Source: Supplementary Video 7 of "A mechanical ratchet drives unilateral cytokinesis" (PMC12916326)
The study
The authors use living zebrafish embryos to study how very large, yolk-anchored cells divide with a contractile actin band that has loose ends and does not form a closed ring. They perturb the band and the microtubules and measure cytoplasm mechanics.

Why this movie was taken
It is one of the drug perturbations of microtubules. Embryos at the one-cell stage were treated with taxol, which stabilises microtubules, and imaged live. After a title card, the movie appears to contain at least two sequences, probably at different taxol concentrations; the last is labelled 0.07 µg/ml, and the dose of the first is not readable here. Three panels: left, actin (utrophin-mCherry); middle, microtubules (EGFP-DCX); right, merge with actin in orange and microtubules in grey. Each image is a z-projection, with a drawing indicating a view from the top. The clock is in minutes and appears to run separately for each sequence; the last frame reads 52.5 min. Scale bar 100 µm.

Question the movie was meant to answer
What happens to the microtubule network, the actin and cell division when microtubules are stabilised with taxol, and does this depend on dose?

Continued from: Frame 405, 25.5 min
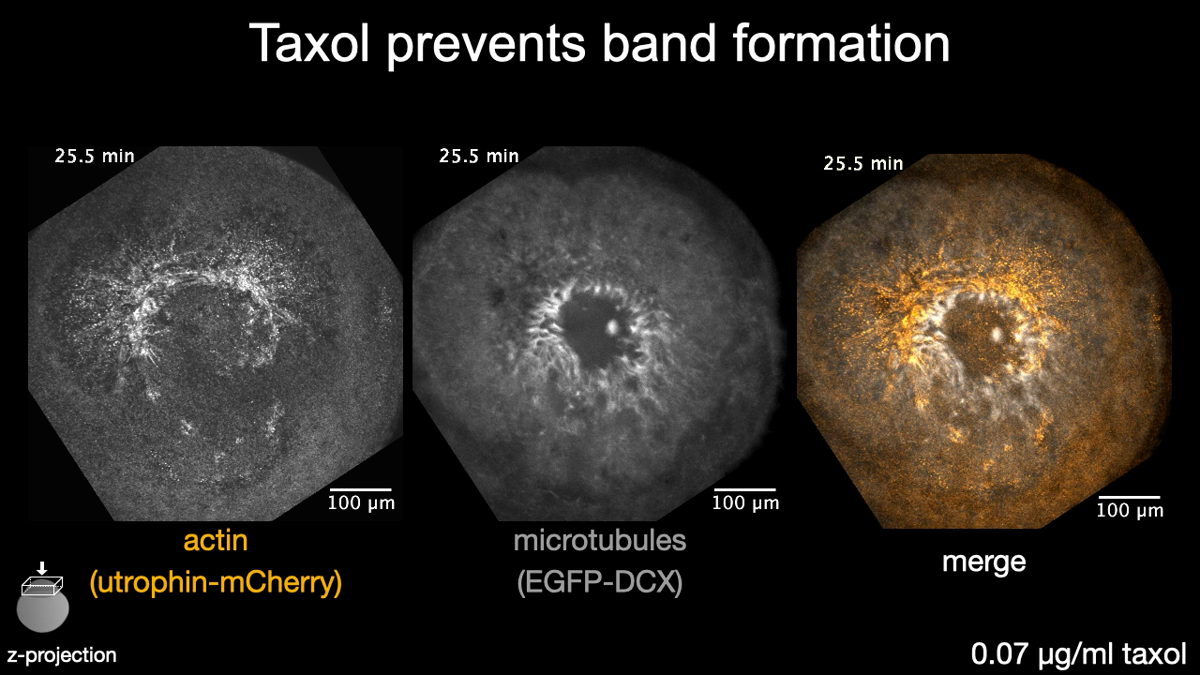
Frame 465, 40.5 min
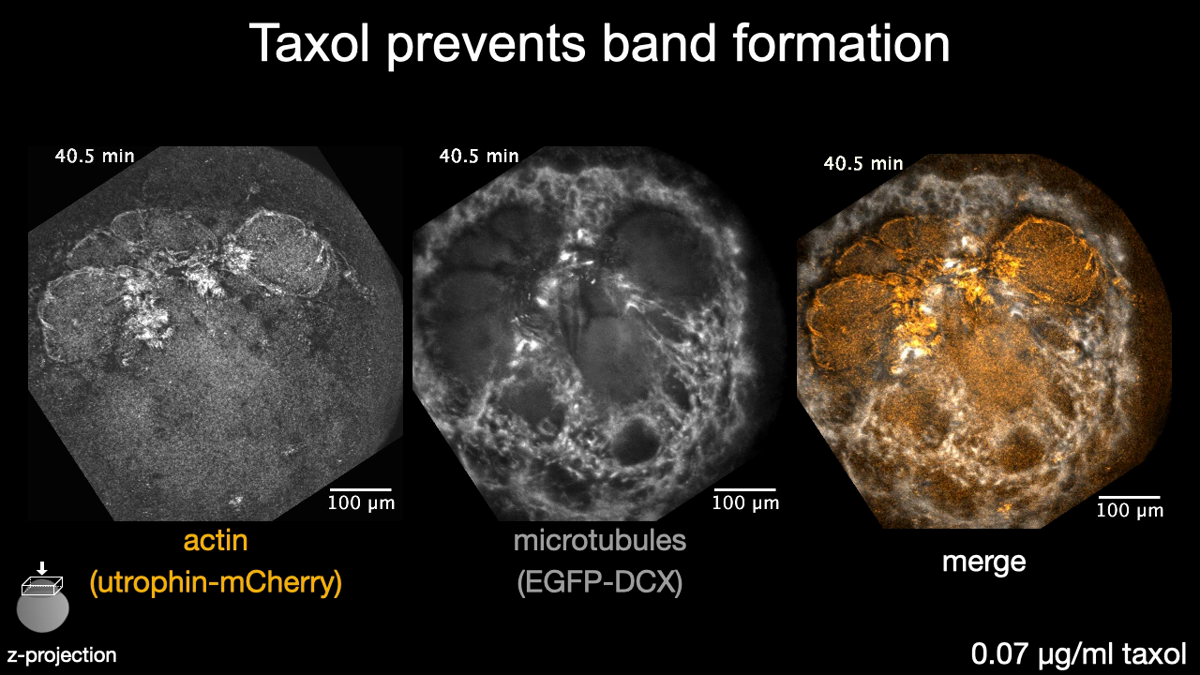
At 0.07 µg/ml the cell still forms no single straight band; it breaks into lobes around an irregular microtubule scaffold. The microtubule ring opens on the side away from the actin belt by 27 min. By 30 min the diffuse EGFP-DCX background has dropped, leaving spokes, a marginal rim and a few bright bodies, probably spindle poles or compact asters. Mitotic loss of labile microtubules, with taxol sparing bundles, would explain this. The bodies then blur from about 33 min as a finer marginal mesh grows, and the largest spreads into a rounded haze with a sharp dark edge on one side, probably a regrowing aster meeting a boundary, consistent with mitotic exit.

Utrophin-mCherry gathers from the curved belt into clumps at the spokes' inner ends, while a straight cable along one spoke persists until about 37.5 min. Faint actin arcs sketch lobes from about 30 min, and by 40.5 min they have sharpened into rounded outlines on that side only. The cortex can therefore still contract and fold, so the failure is in organising a band; whether these lobes are nucleated or fully separated is unknown.

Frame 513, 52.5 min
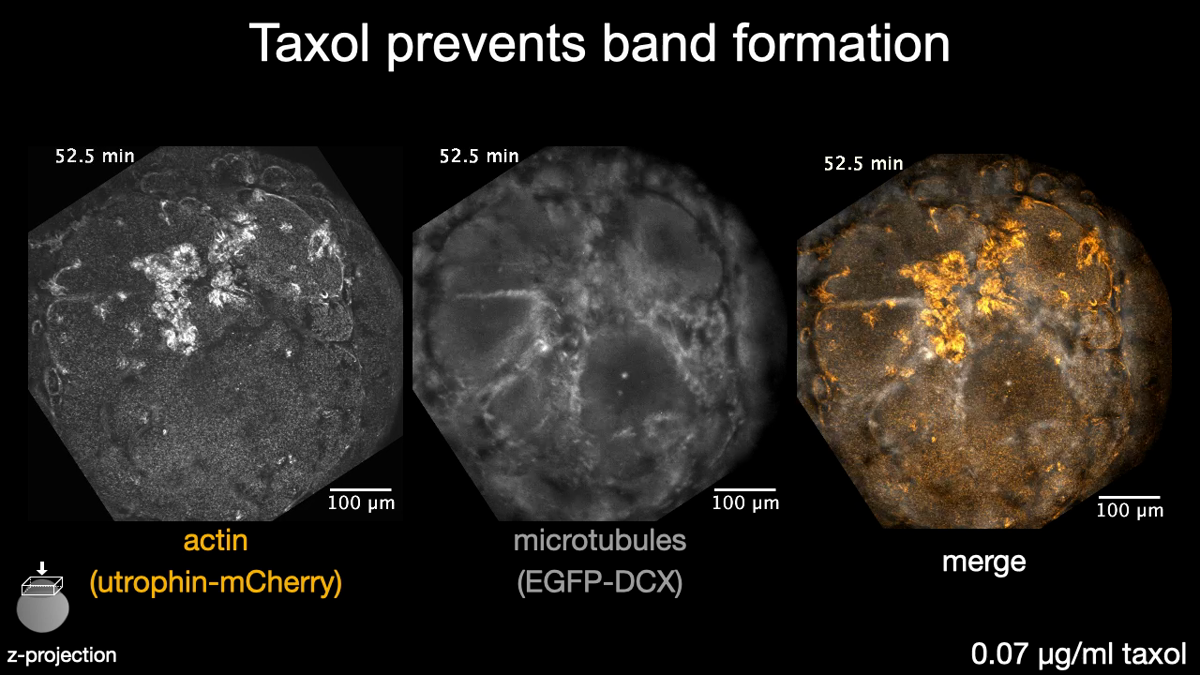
At 0.07 µg/ml the cell still makes no lasting band, and its partial cleavage comes undone. Up to 49.5 min utrophin-mCherry keeps outlining the lobes while the central clumps compact into petal-like masses and small actin stars spread over the lobe surfaces. By 52.5 min most outlines have broken into marginal fragments, so the lobes were probably surface folds that relaxed. Small rounded bulges at the margin may be blebs.

The microtubule mesh fades into haze from about 43.5 min, then by 52.5 min EGFP-DCX resolves into large cleared domains separated by straight spokes. One domain, cleared over about 120 µm, holds a bright dot with a fainter one about 30 µm away, perhaps a pair of centrosomes at mitotic entry. Clearing around the bright dot had already begun at 51 min with no shift of the image, so it is probably real rather than a change in imaging depth. The previous hole opened around a single body at about 24–25.5 min, so the nuclear cycle may still be running without division.

Only faint actin follows these spokes, so microtubule boundaries alone do not suffice for a band. Across these two embryos, the lower dose spares band assembly and the higher blocks it; the lower dose's ingression block remains less directly shown.

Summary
The early zebrafish blastodisc divides with an open-ended actin band. Opposing asters set its plane, and microtubules may anchor it; their mitotic disassembly could soften the cytoplasm and let the furrow ingress.

At 0.035 µg/ml taxol, asters met at a microtubule-poor midplane at 0 min, and the actin band formed there by about 2–9 min. Second spindles assembled at 10–13 min and asters regrew by 16 min. Second furrows formed by about 30 min, third spindles at 32–35 min, and new actin-cleared planes by 45.5 min. Microtubules beside the first furrow outlasted two mitoses and built a dense star, and the first band survived, while the second furrows lost actin, in one half by 35 min and in the other from 38 min.

At 0.07 µg/ml, a bipolar spindle gave way to asters with a midplane by 7.5 min, but ectopic clusters had formed ahead of them, the asters stalled short of the margin, and no straight band followed. Actin formed a curved belt (21 min), clumps and lobe outlines (from 30, clear by 40.5 min), and most outlines fragmented by 52.5 min.

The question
The movie answers this partly. At 0.035 µg/ml, taxol leaves furrow positioning and band assembly working (9.0 min), while microtubules persist beside the first band (17.0 and 45.5 min). Persistence through the first mitosis is not itself the drug effect: an untreated embryo in another movie of the study gains the same strip, but loses most of it within about 7–10 min of leaving mitosis, whereas here it stays well over twice the bulk level to the end. At 0.07 µg/ml, microtubules bundle ectopically, actin clumps, and no lasting band forms (15.0–52.5 min). The contrast supports dose dependence, but each dose shows one embryo and this movie has no untreated control; the one compared is a side view.

Band persistence at the lower dose is clear; stabilisation relative to normal is not measured. Blocked ingression is the weakest point: the first groove persists and second furrows appear to regress, but a top projection shows no furrow depth. Cytoplasmic stiffness is not visible. The sudden change at 17 min is largely a reset of the imaged volume, not cell behaviour.

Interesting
Cortical actin clears along each division plane before a band appears inside it (from 0, 18.5 and 44 min at the lower dose). Untreated embryos do this too, so taxol spares it. It could reflect flow into the band or local disassembly; in frog egg extract, the signalling zone between asters disassembles F-actin (PMC7759381). I am confident of the order, not the cause; tracking actin speckles, with and without myosin inhibition, would separate them.

The second furrows lose actin while microtubules remain dense along their inner parts (45.5 min). Microtubule persistence alone may therefore not maintain a band; furrow age or RhoA activity could matter. I am moderately sure, since flattening could contribute. Imaging a RhoA reporter in side view, and cutting microtubules beside each furrow, would test it.

Ectopic microtubule clusters gain actin shells and actin-poor moats (about 25–30 min), yet the sharp midplane at the higher dose recruits no band. Clusters might divert tubulin or furrow signals. This is a guess; imaging Aurora B and centralspindlin, and ablating clusters, would test it.

